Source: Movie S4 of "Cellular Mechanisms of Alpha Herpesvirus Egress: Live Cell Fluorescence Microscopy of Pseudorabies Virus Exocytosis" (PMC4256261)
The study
The authors use live TIRF microscopy, which images only the region close to the coverslip, to film pseudorabies virus (PRV) particles leaving non-polarized pig kidney epithelial cells (PK15), and to test which cellular proteins are present when they leave.

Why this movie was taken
It is a three-colour experiment asking whether signals seen with the small GTPase Rab6a involve assembled virus or only the viral membrane protein gM. Cells were transduced with an adenovirus vector for mCherry-Rab6a, then co-infected with PRV 486 (gM-pHluorin) and PRV 950 (mTurquoise2-VP26 capsid). Colours are assigned in the matching figure, and presumably here: Rab6a blue, gM-pHluorin green, capsids red. pHluorin is dim at acidic pH, as inside secretory vesicles, and bright at neutral pH, as in the medium. Imaging was about 4.5–5 h after PRV infection. Single merged panel; the time course is 13.7 min in 390 frames (about 2 s per frame, calculated). No clock or scale bar is visible in the frames seen.

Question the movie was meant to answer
When gM-pHluorin signal brightens at the cell surface, are Rab6a and capsid signals found at the same place or not?

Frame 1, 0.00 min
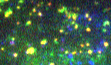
At the base of this pig kidney cell, pseudorabies virus is nearing or completing its exit. Capsids assembled in the nucleus and carrying VP26 gain their final envelope, studded with gM, by budding into cytoplasmic membranes of the trans-Golgi/endosomal type. Each virion then rides inside a transport vesicle to the plasma membrane, where fusion releases it. Rab6a normally marks Golgi-derived secretory carriers and helps them travel and dock. Because the acidic vesicle lumen dims gM-pHluorin, fusion should appear as sudden brightening; the test is whether Rab6a and VP26 sit at that spot, separating virion release from delivery of gM alone.

The cell already has many assembled particles near its lower surface: most bright gM puncta overlap VP26, and the larger ones are probably clusters. Their bright gM suggests neutral surroundings, so many have probably already been released and remain trapped against the cell, though one frame cannot show when. A few VP26-rich, gM-poor spots could be virions in acidic vesicles or capsids not yet enveloped. Rab6a lies mostly in separate patches, presumably carriers, but overlaps some particles, and one gM–Rab6a structure has relatively little VP26. Diffuse gM probably reflects protein already in the plasma membrane.

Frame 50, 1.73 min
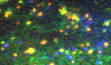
The cell probably releases at least six virions in this interval, and most sites carry Rab6a first. Below the upper-right cluster, a Rab6a spot gives way to gM with VP26 by 0.21 min. Near the lower edge, a Rab6a–VP26 spot seen at 0.67–0.74 min becomes gM–VP26 by 0.88 min. At the upper-right cluster, Rab6a waits at two places, which brighten in gM and VP26 at 1.34 and 1.41 min as Rab6a is lost. The left-edge site does the same at 1.16 min, so it too is probably a virion.

The clearest case ends at 1.73 min in the lower middle of the field: a Rab6a–VP26 spot stays almost in place from the start with no gM signal, then gM-pHluorin brightens within a frame or two. The simplest reading is that a fusion pore opened and neutralized the acidic lumen around an enveloped particle.

VP26 often jumps together with gM, perhaps because fusion brings the capsid closer to the glass within the thin illuminated layer.

Most gM–VP26 particles held position, supporting retained virions, while Rab6a patches moved as carriers would. Older particles shift toward VP26 as their gM signal falls, most likely by pHluorin bleaching.

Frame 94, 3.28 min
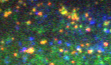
The cell probably releases another virion to the lower right of centre. A Rab6a–VP26 signal arrives there by 2.43 min with little gM; gM-pHluorin then rises from about 2.85 min, and the gM–VP26 spot stays through 3.28 min. Rab6a remains beside it, so some carrier membrane is still nearby or another carrier waits.

The cell also delivers gM without a detectable capsid. Between the bright clusters and the right edge, a compact gM spot appears at 2.32 min with little VP26, holds its place and keeps about half its brightness through 3.28 min. Free gM would spread in the membrane, so this is perhaps a light particle, an enveloped particle without a capsid, which PRV releases from the same Rab6a carriers (PMC4959669). An untagged capsid is also possible in this co-infection. No distinct Rab6a marked the site just before. At the right edge, a gM–Rab6a structure gains gM at about 2.1 min without VP26.

The virion released at 1.73 min is still at its site with steady VP26 and fading gM, as expected for a retained particle whose pHluorin bleaches.

By 3.03 min, a Rab6a–VP26 spot reached the large left-hand cluster without a clear gM flash, so it may be an unfused virion carrier.

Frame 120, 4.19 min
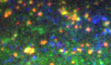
The cell probably released the virion from the Rab6a–VP26 carrier that had reached the large left-hand cluster. Between 3.28 and 3.73 min the carrier stayed against the cluster's left side with little gM signal. At about 3.80 min gM-pHluorin rose sharply and VP26 strengthened with it; gM stayed bright through 4.19 min as local Rab6a weakened. This fits fusion-pore opening and lumen neutralization, and favours the earlier unfused-carrier reading over chance overlap. The virion apparently remains beside the cluster, suggesting a repeatedly used or sticky exit site.

Nearer the left edge, a compact Rab6a spot seen at 3.87–3.95 min was replaced at almost the same place by gM at 4.01 min. VP26 appeared in the same step and remained, so this is probably another virion whose capsid was hard to see before fusion, rather than gM alone.

Near the top edge, gM–VP26 spots also appeared at 3.49 and 3.66 min, the first above the upper-right cluster, without a distinct Rab6a carrier.

The earlier capsid-poor gM spot has faded while nearby virions persist. Bleaching, loss of the particle from the illuminated layer, or internalization and reacidification could each explain that.

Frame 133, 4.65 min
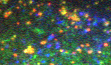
The cell probably releases another virion at the large left-hand cluster. A Rab6a–VP26 spot with little gM signal lingered against the cluster's upper edge until about 4.5 min, and gM-pHluorin became bright there at about 4.61 min, with stronger VP26. The wait followed by abrupt brightening fits a docked carrier opening a fusion pore and neutralizing its lumen. A second probable release here strengthens the idea of a favoured exit site, although it is too early to see whether the virion stays.

To the lower right of this cluster, at the very edge of the field, a Rab6a spot with some VP26 was present from 4.26 min. At 4.44 min Rab6a fell while gM rose and VP26 strengthened, and a gM–VP26 spot remains through 4.65 min. This is probably a third kind of evidence for the same sequence, a virion release, although the field edge cuts the particle. The Rab6a and gM around it spread or move away, so some gM may have entered the plasma membrane too.

Between the upper-right cluster and the centre, a fainter spot with some VP26 gains gM at 4.54 min.

Near the centre, an elongated Rab6a carrier has VP26 at one tip from 4.51 min but little gM, perhaps an unfused virion carrier.

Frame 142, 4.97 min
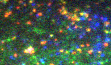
The cell probably releases several virions in quick succession, with Rab6a at each site before gM brightens. Near the centre, the elongated Rab6a carrier with VP26 at one tip did prove to be a likely virion carrier: the tip kept little gM signal through 4.79 min, then gM-pHluorin was bright there by 4.86 min. Beside the upper-right cluster, Rab6a waited from about 4.2 min with only weak VP26; at 4.86 min gM and VP26 rose together as Rab6a vanished. At both sites a gM–VP26 spot remains, as expected if fusion neutralizes the lumen, Rab6a leaves the membrane and the virion stays attached outside.

Right of centre, gM rises by 4.72 min where Rab6a had touched a long-standing VP26 particle. VP26 does not increase, so this delivery may have carried no tagged capsid: gM alone or a light particle joining an old virion would fit as well as a new virion.

At the right edge, gM also brightened by 4.86 min where a Rab6a–VP26 spot had lingered, but a faint gM signal already lay beside it, making this case less certain.

A Rab6a carrier reached the large left-hand cluster from above and overlapped it by 4.93 min. It may be another delivery to this favoured site, but the cluster's existing gM would obscure a fusion flash.

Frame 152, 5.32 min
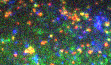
The cell probably releases three more virions. At the right edge, a Rab6a spot that had waited from about 4.3 min is replaced by a compact gM spot at 5.00–5.04 min; VP26 rises in the same step and both stay through 5.32 min, as a retained virion would. Higher on the same edge, the lower half of a mixed Rab6a–VP26 spot gains gM by 5.07 min, again with added VP26 and loss of Rab6a.

Near the upper-left edge, a Rab6a spot gives way to gM at 5.18 min. VP26 is weaker than gM there but rises with it and stays, so this too is probably a virion rather than gM alone.

At the large left-hand cluster, the overlapping Rab6a is gone by 5.04 min, but the cluster's gM and VP26 are too bright in the display to show whether anything fused.

Near the left edge, the virion probably released at 4.01 min slides toward a neighbouring particle by 5.32 min, so released virions can stay attached and still move a little.

The scattered Rab6a patches on the right gather into an elongated mass with little gM signal, probably clustered carriers or Golgi-derived membrane whose lumen remains acidic. Traces of VP26 within it by 5.32 min could be unfused virions.

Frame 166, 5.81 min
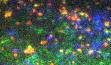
The cell probably releases another virion, in one of the clearest events so far. Right of centre, between the upper-right cluster and the lower particles, a Rab6a–VP26 spot with little gM signal stayed in place through 5.39 min. By 5.42–5.49 min gM-pHluorin was bright there and Rab6a was no longer distinct. The gM–VP26 spot persists to 5.81 min, as expected if fusion neutralized the lumen, Rab6a left the membrane and the virion stayed attached.

Another virion probably joins the isolated upper-left cluster. Rab6a settles against its right side from about 5.4 min, and at 5.71 min Rab6a disappears while gM and VP26 rise together, leaving the cluster larger at that place.

Left of the large left-hand cluster, a Rab6a carrier, possibly holding VP26, arrives just above an old VP26 particle by 5.60 min and has not clearly fused.

Below that cluster, a Rab6a–gM patch with little VP26 gave way to diffuse gM by 5.39 min, suggesting gM-only delivery and spread.

The elongated Rab6a mass loosened after 5.63 min while its gM stayed low, more like carriers redistributing than fusing together.

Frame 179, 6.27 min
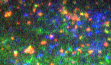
The cell probably releases another virion left of the large left-hand cluster. The Rab6a carrier that had settled just above a VP26 particle stayed there with little gM signal through 6.06 min, then gM-pHluorin was bright at the spot by 6.13 min. The gM signal persists to 6.27 min while Rab6a is no longer distinct. This fits a docked carrier opening a fusion pore, and supports the earlier suspicion that it held a capsid, although the particle just below makes its VP26 hard to separate.

Near the centre, a new Rab6a–VP26 carrier with little gM signal appears by 6.06 min, approaches the virion probably released earlier, and overlaps it by 6.27 min. The combined signal there can come from overlap alone, so fusion is not established. Its arrival suggests another carrier using a favoured exit site, perhaps along a shared microtubule track.

Below the large cluster, Rab6a with gM gives way to spread-out gM by 5.88 min, possibly another gM-only delivery. The right-hand Rab6a mass keeps rearranging without brightening in gM.

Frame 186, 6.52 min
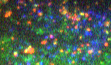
The cell probably releases another virion just below and to the right of the central carrier. A small Rab6a signal lay beneath a VP26 particle at 6.27 min, and gM-pHluorin was bright there by 6.30 min. The compact gM spot stays through 6.52 min, and VP26 rises in the same step as gM, as expected for a virion held at the surface after fusion, although the capsid was not distinct beforehand and the neighbouring particle complicates the reading.

The Rab6a–VP26 carrier that reached the central site has not visibly fused: Rab6a persists and gM does not brighten, so it may still be docked or waiting. A second, capsid-poor Rab6a spot lies just to its lower left.

gM-only delivery probably continues in parallel. Near the lower centre, a capsid-poor gM–Rab6a patch is bright through about 6.37 min, then weakens by 6.52 min. Right of centre, a Rab6a spot gives way to diffuse gM by 6.41 min, which then weakens. Both fit gM spreading in the plasma membrane, though carriers leaving the illuminated layer remain possible.

The right-hand Rab6a mass scatters while gM stays low, strengthening the view of redistributing carriers.

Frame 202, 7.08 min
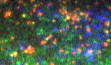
The cell probably releases several virions in quick succession. The clearest is in the upper left, just right of the isolated virion cluster. A Rab6a spot with some VP26 and little gM stayed docked there through 6.80 min, then gM-pHluorin was bright at that place by 6.90 min. Rab6a is lost while a gM–VP26 spot persists, as expected if fusion neutralizes the lumen and the virion stays attached.

The waiting central carrier also appears to resolve. By 6.90 min Rab6a–VP26 lies just lower left of the VP26 particle it had overlapped, and gM brightens there by 7.08 min as Rab6a fades. The carrier may have shifted along before fusing, or a second carrier beside it may have fused.

By 6.80 min, compact gM spots also appear between the centre and the upper-right cluster and at that cluster's lower edge, where mixed Rab6a–VP26 signal lay earlier; both persist, suggesting releases. Another gM–VP26 spot, left of the large left-hand cluster, has no clear Rab6a beforehand. A Rab6a–VP26 carrier newly beside that cluster remains probably unfused.

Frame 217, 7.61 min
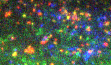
The cell probably releases two more virions around the upper-right cluster. At the cluster's right end, Rab6a lay beside a VP26 particle; at 7.33 min gM-pHluorin and VP26 rose together just next to it, and the new gM–VP26 spot persists to 7.61 min. At the particle just below the cluster, Rab6a flanked VP26 at 7.08 min with modest gM; gM rose by 7.18 min with some added VP26 and stays, fitting fusion next to a particle already there.

At the central site, gM peaks with VP26 around 7.1 min and a weaker gM–VP26 spot then stays, supporting the release there. A separate Rab6a–VP26 spot is prominent just beside it from about 7.36 min with little gM of its own, so a second carrier now waits at the same place. The Rab6a–VP26 carrier beside the left-hand cluster departs without a clear flash.

The cell also releases gM without a detectable capsid. Right of centre, faint Rab6a at 7.50 min is followed by a bright, compact gM spot by 7.61 min with no VP26. Another capsid-poor gM patch strengthens lower right of centre at 7.33 min.

Beneath the lower-right mixed patch, Rab6a extends as a tubule, then regathers without gM brightening, as unfused carrier membrane would.

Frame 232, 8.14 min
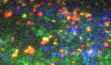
The cell probably releases the virion from the carrier waiting at the central site. Rab6a and VP26 stay together there with little gM through 7.68 min, then gM-pHluorin and VP26 rise sharply at about 7.75 min and remain high as Rab6a falls. This fits fusion and lumen neutralization around a retained virion, with Rab6a leaving the membrane. The weaker gM–VP26 spot beside it was already present, so this is probably the second release at this place within a minute.

Left of the large left-hand cluster, a Rab6a spot touching a gM–VP26 particle gives way to gM with VP26 by 7.68 min. The signal persists, suggesting another virion joined the one already there.

Right of centre, a Rab6a–VP26 carrier gains a gM–VP26 spot at its lower edge only by 8.10–8.14 min, too late to judge persistence. Nearer the lower edge, another Rab6a–VP26 spot remains gM-poor, probably an unfused carrier.

The capsid-free gM spot right of centre peaks at about 7.7 min and stays compact and in place to 8.14 min with no VP26. Free gM would have spread by then, so it is more likely a light particle, or a virion whose capsid carries no tag.

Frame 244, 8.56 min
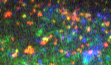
The cell probably releases three more virions, and the pending site right of centre now looks like a fourth. Just up and left of that site, beside a VP26 particle bordered by Rab6a, gM-pHluorin brightens with added VP26 by 8.35 min and stays. At the right edge, a Rab6a carrier reached a VP26 particle by 8.28 min, and a compact gM spot with VP26 appeared on its near side at 8.42 min and persists. Lower on the same edge, gM and VP26 rise together at 8.28 min, without a distinct Rab6a carrier. The pending gM–VP26 spot also stays, as a retained virion would.

In the upper left, the cell probably delivers gM without a capsid. Rab6a had long been docked against the upper side of a VP26 particle; at 8.28 min it vanishes and a small gM spot takes its place, still visible at 8.56 min, while VP26 does not increase. A light particle or locally held gM fits best.

The Rab6a–VP26 carrier near the lower edge shifts without brightening and probably remains unfused.

The lower-right Rab6a mass spreads. gM strengthens along its lower part only at 8.56 min, too late to tell delivery from overlap with surface gM.

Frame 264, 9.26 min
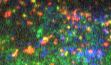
The cell probably releases at least four virions. Near the top edge, left of centre, gM-pHluorin and VP26 rise together at 8.91 min in the strongest step of this interval, with little Rab6a seen beforehand. At the right edge, another gM–VP26 spot appears at 9.05 min, beside particles already there. Near the lower edge, gM with VP26 appears at 9.23 min close to the waiting Rab6a–VP26 carrier; that carrier keeps its Rab6a and stays gM-poor, so a neighbouring virion probably left first.

Just right of the isolated upper-left cluster, a Rab6a–VP26 carrier with little gM signal appears by 8.91 min and stays nearly in place through 9.16 min; by 9.26 min a gM–VP26 spot has replaced it. A docked carrier opening its fusion pore explains this order, though the spot's persistence is untested.

At the pending site right of centre, gM peaks together with Rab6a and VP26 at 8.66 min. Rab6a then lies beside the persisting, weaker gM–VP26 spot, so another carrier may have arrived.

Left of the upper-right cluster, a VP26-poor gM spot appears at 9.12 min, possibly gM alone or a light particle.

The lower-right Rab6a mass loses its gM overlap by 8.80 min, so delivery there remains unproven.

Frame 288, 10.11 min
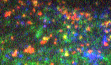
The cell probably releases two more virions, both seen just before 10.11 min. Near the centre, a Rab6a carrier with some VP26 waited almost in place while its gM stayed weak through 9.97 min; by 10.11 min gM-pHluorin is bright around the VP26 and Rab6a is no longer distinct. Nearer the lower edge, the Rab6a–VP26 carrier suspected earlier of being unfused stayed beside a gM–VP26 particle through 9.97 min, then gave way to bright gM with VP26. Fusion-pore opening and lumen neutralization explain both, but persistence is untested and the neighbouring particle complicates the second.

Just right of the upper-left cluster, the gM–VP26 spot seen at 9.26 min remains with weaker gM, supporting release and retention. Left of centre, a VP26-poor gM patch dims and becomes more diffuse, as expected for free gM spreading in the plasma membrane.

The lower-right Rab6a mass regathers beside VP26 without a lasting gM gain, so its membrane probably remains largely unfused.

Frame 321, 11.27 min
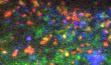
The cell probably releases another virion near the left edge, and both releases suspected at 10.11 min now look firmer. The particles near the centre and nearer the lower edge keep bright gM with VP26 through 11.27 min without lasting Rab6a, as retained virions would. Near the left edge, a small Rab6a carrier moves in from about 10.39 min and is at the site by 10.53–10.60 min; at about 10.64 min it is replaced by bright gM with equally strong VP26, which persists. Here the carrier waited only seconds, so long docking is not needed before fusion.

Beside the upper right-edge cluster, a gM spot appears at 10.53 min where Rab6a had been, and stays. Its VP26 is weaker than its gM and neighbouring capsids interfere, so this could be a virion or a light particle.

New gM-poor Rab6a spots gather below the upper-right cluster, and one with probable VP26 appears above the large left-hand cluster by 11.27 min. These are probably unfused carriers. The lower-right Rab6a mass becomes more compact while gM stays low, again suggesting acidic membrane being rearranged rather than fusing.

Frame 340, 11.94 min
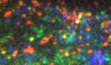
The cell probably releases two virions in quick succession at the lower edge of the upper-right cluster, where gM-poor Rab6a spots had gathered. At the lower site, gM-pHluorin and VP26 brighten next to Rab6a at 11.38 min, and by 11.48 min Rab6a has largely gone from the spot. Just above it, a Rab6a spot gives way to gM–VP26 by 11.62 min. Both persist to 11.94 min, fitting fusion, Rab6a loss and virion retention. The gM haze beside them fades, as free gM spreading in the membrane would.

Near the lower left corner, a Rab6a–VP26 spot at 11.62 min becomes gM–VP26 by 11.73 min and remains. The carrier waiting above the large left-hand cluster stays gM-poor through 11.83 min; bright gM with VP26 replaces it, slightly to the right, by 11.94 min. It probably fused after a final short movement, but persistence is untested.

Near the upper-right edge, Rab6a gives way to a compact gM spot at 11.31 min with no VP26, and the spot stays in place through 11.94 min. A Rab6a carrier probably delivered gM without a tagged capsid, and the compact, lasting signal suits a light particle better than free gM.

The lower-right Rab6a mass loosens, still mostly gM-poor.

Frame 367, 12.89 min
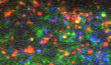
The cell probably releases a virion near the upper-right edge, in the strongest step of this interval. Next to the compact, capsid-poor gM spot that had stayed there, gM-pHluorin and VP26 rise together at 12.75 min where Rab6a had lingered, and both remain bright through 12.89 min. A virion therefore probably joined a site first used without a detectable capsid.

The cell may also deliver gM alone just below an isolated VP26 particle right of centre. Rab6a, with a trace of VP26, gathers there by 12.12 min; weak gM appears at its lower side by 12.36–12.43 min, then becomes diffuse by about 12.75 min. No lasting VP26 spot remains, unlike at virion-release sites; gM spreading in the plasma membrane fits, though the carrier could have left the illuminated layer.

Above the large left-hand cluster, the gM–VP26 spot from 11.94 min persists with weakening gM, supporting release and retention.

A Rab6a–VP26 carrier stays just right of that cluster from 12.12 min without gM brightening, probably docked but unfused. The lower-right Rab6a mass disperses without a matching gM rise, again suggesting redistributing carriers.

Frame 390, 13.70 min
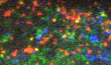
The cell probably releases three more virions. The carrier waiting just right of the large left-hand cluster, with Rab6a and VP26 together, stays gM-poor through about 13.2 min; by 13.28–13.31 min gM-pHluorin is bright with VP26 there and Rab6a has largely gone, confirming the earlier suspicion that it was docked but unfused. Left of the upper-right cluster, Rab6a lay against an older, gM-faded virion at 12.89 min; at 12.96 min gM and VP26 both jump there, so a second virion probably joined it. Both spots persist to 13.70 min, as retained virions would. Near the lower left corner, a faint Rab6a signal gives way to gM with VP26 at 13.45 min, beside older particles, and this also stays to the end.

Along the left edge, Rab6a crosses a band of gM already in the membrane around 13.42–13.56 min without distinct VP26. This could be gM-only delivery, but the overlap alone does not show it.

So Rab6a probably accompanies both virion exit and some capsid-free gM delivery, though dim or untagged capsids could be missed.

The Rab6a membrane at the right regathers after 13.17 min while gM stays low, consistent with clustering of unfused, acidic carriers.

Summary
PRV virions, already enveloped with gM, appear to leave this cell inside acidic carriers, many of them bearing Rab6a. A carrier reaches the cell base, waits from seconds to more than a minute, then fuses; its lumen neutralizes and gM-pHluorin brightens within a frame or two. Rab6a then usually falls, as expected if it detaches or diffuses away after fusion, while the gM–VP26 virion stays attached. Many particles were already bright at 0.00 min, suggesting earlier releases. Probable releases run through the whole movie, from 0.21 min to 13.45 min, with clear examples at 1.34–1.41, 1.73, 4.86, 5.42, 6.83, 7.33, 7.75, 8.91, 10.04–10.07, 10.64, 11.4–11.9, 12.75 and 13.28 min. The central site probably released two virions, near 7.0 and 7.75 min. Alongside these, capsid-poor gM signals appeared, some compact and lasting (2.32, 7.61 and 11.31 min), others spreading or fading. A Rab6a-rich, gM-poor membrane mass at the right repeatedly gathered and scattered, probably unfused carriers. All fusions are inferred from brightening, since pores cannot be seen.

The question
The movie mostly answers it: yes for many sites, not for all. Of about 107 abrupt gM rises, roughly 70 came with a VP26 rise, and most of those kept gM and VP26 together a minute later. Distinct Rab6a preceded a little over half of them, against about one in ten at the same places at other times. VP26 was clearly visible before fusion in only about half; elsewhere it rose with gM, probably as the capsid came closer to the glass. About 29 rises had almost no VP26: over half lost most of their signal within about a minute, as free gM spreading would, while about a third stayed compact, as light particles would. Some followed Rab6a (8.28 and 11.31 min). PRV is known to release glycoproteins, light particles and virions with Rab6a present (PMC4959669). The exact proportions are uncertain because only one co-infecting virus carries the capsid tag, and crowding or overlapping membranes could mislead.

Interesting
First, releases recur beside existing particles, notably at the large left-hand cluster (3.80, 4.61 and 13.28 min) and the upper-right cluster. About 70% of strong virion events fell within roughly one particle width of an older VP26 particle, against 45% of positions across the cell. Favoured fusion sites fed by microtubules could explain this, as proposed for HSV-1 (PMC11406995). Confidence is moderate; image microtubules and the exocyst, and depolymerize microtubules.

Second, waiting times vary widely: one carrier stayed right of that cluster from 12.12 to about 13.28 min, while another at the left edge fused within seconds of arriving at 10.5–10.6 min. Tethering or fusion priming, rather than transport, may limit exit for some carriers. Confidence is moderate; track every carrier and perturb SNAREs or Rab6a.

Third, particles bright at the start lose about half their gM contrast by 3.5 min and over 90% by 12.3 min, while VP26 falls only about 15%; newly released particles are gM-bright and then fade too. Bleaching after exposure is the likeliest cause, but re-uptake into acidic compartments is possible. Confidence is high in the change, moderate in its cause; vary the illumination, and add ammonium chloride to see whether gM recovers.

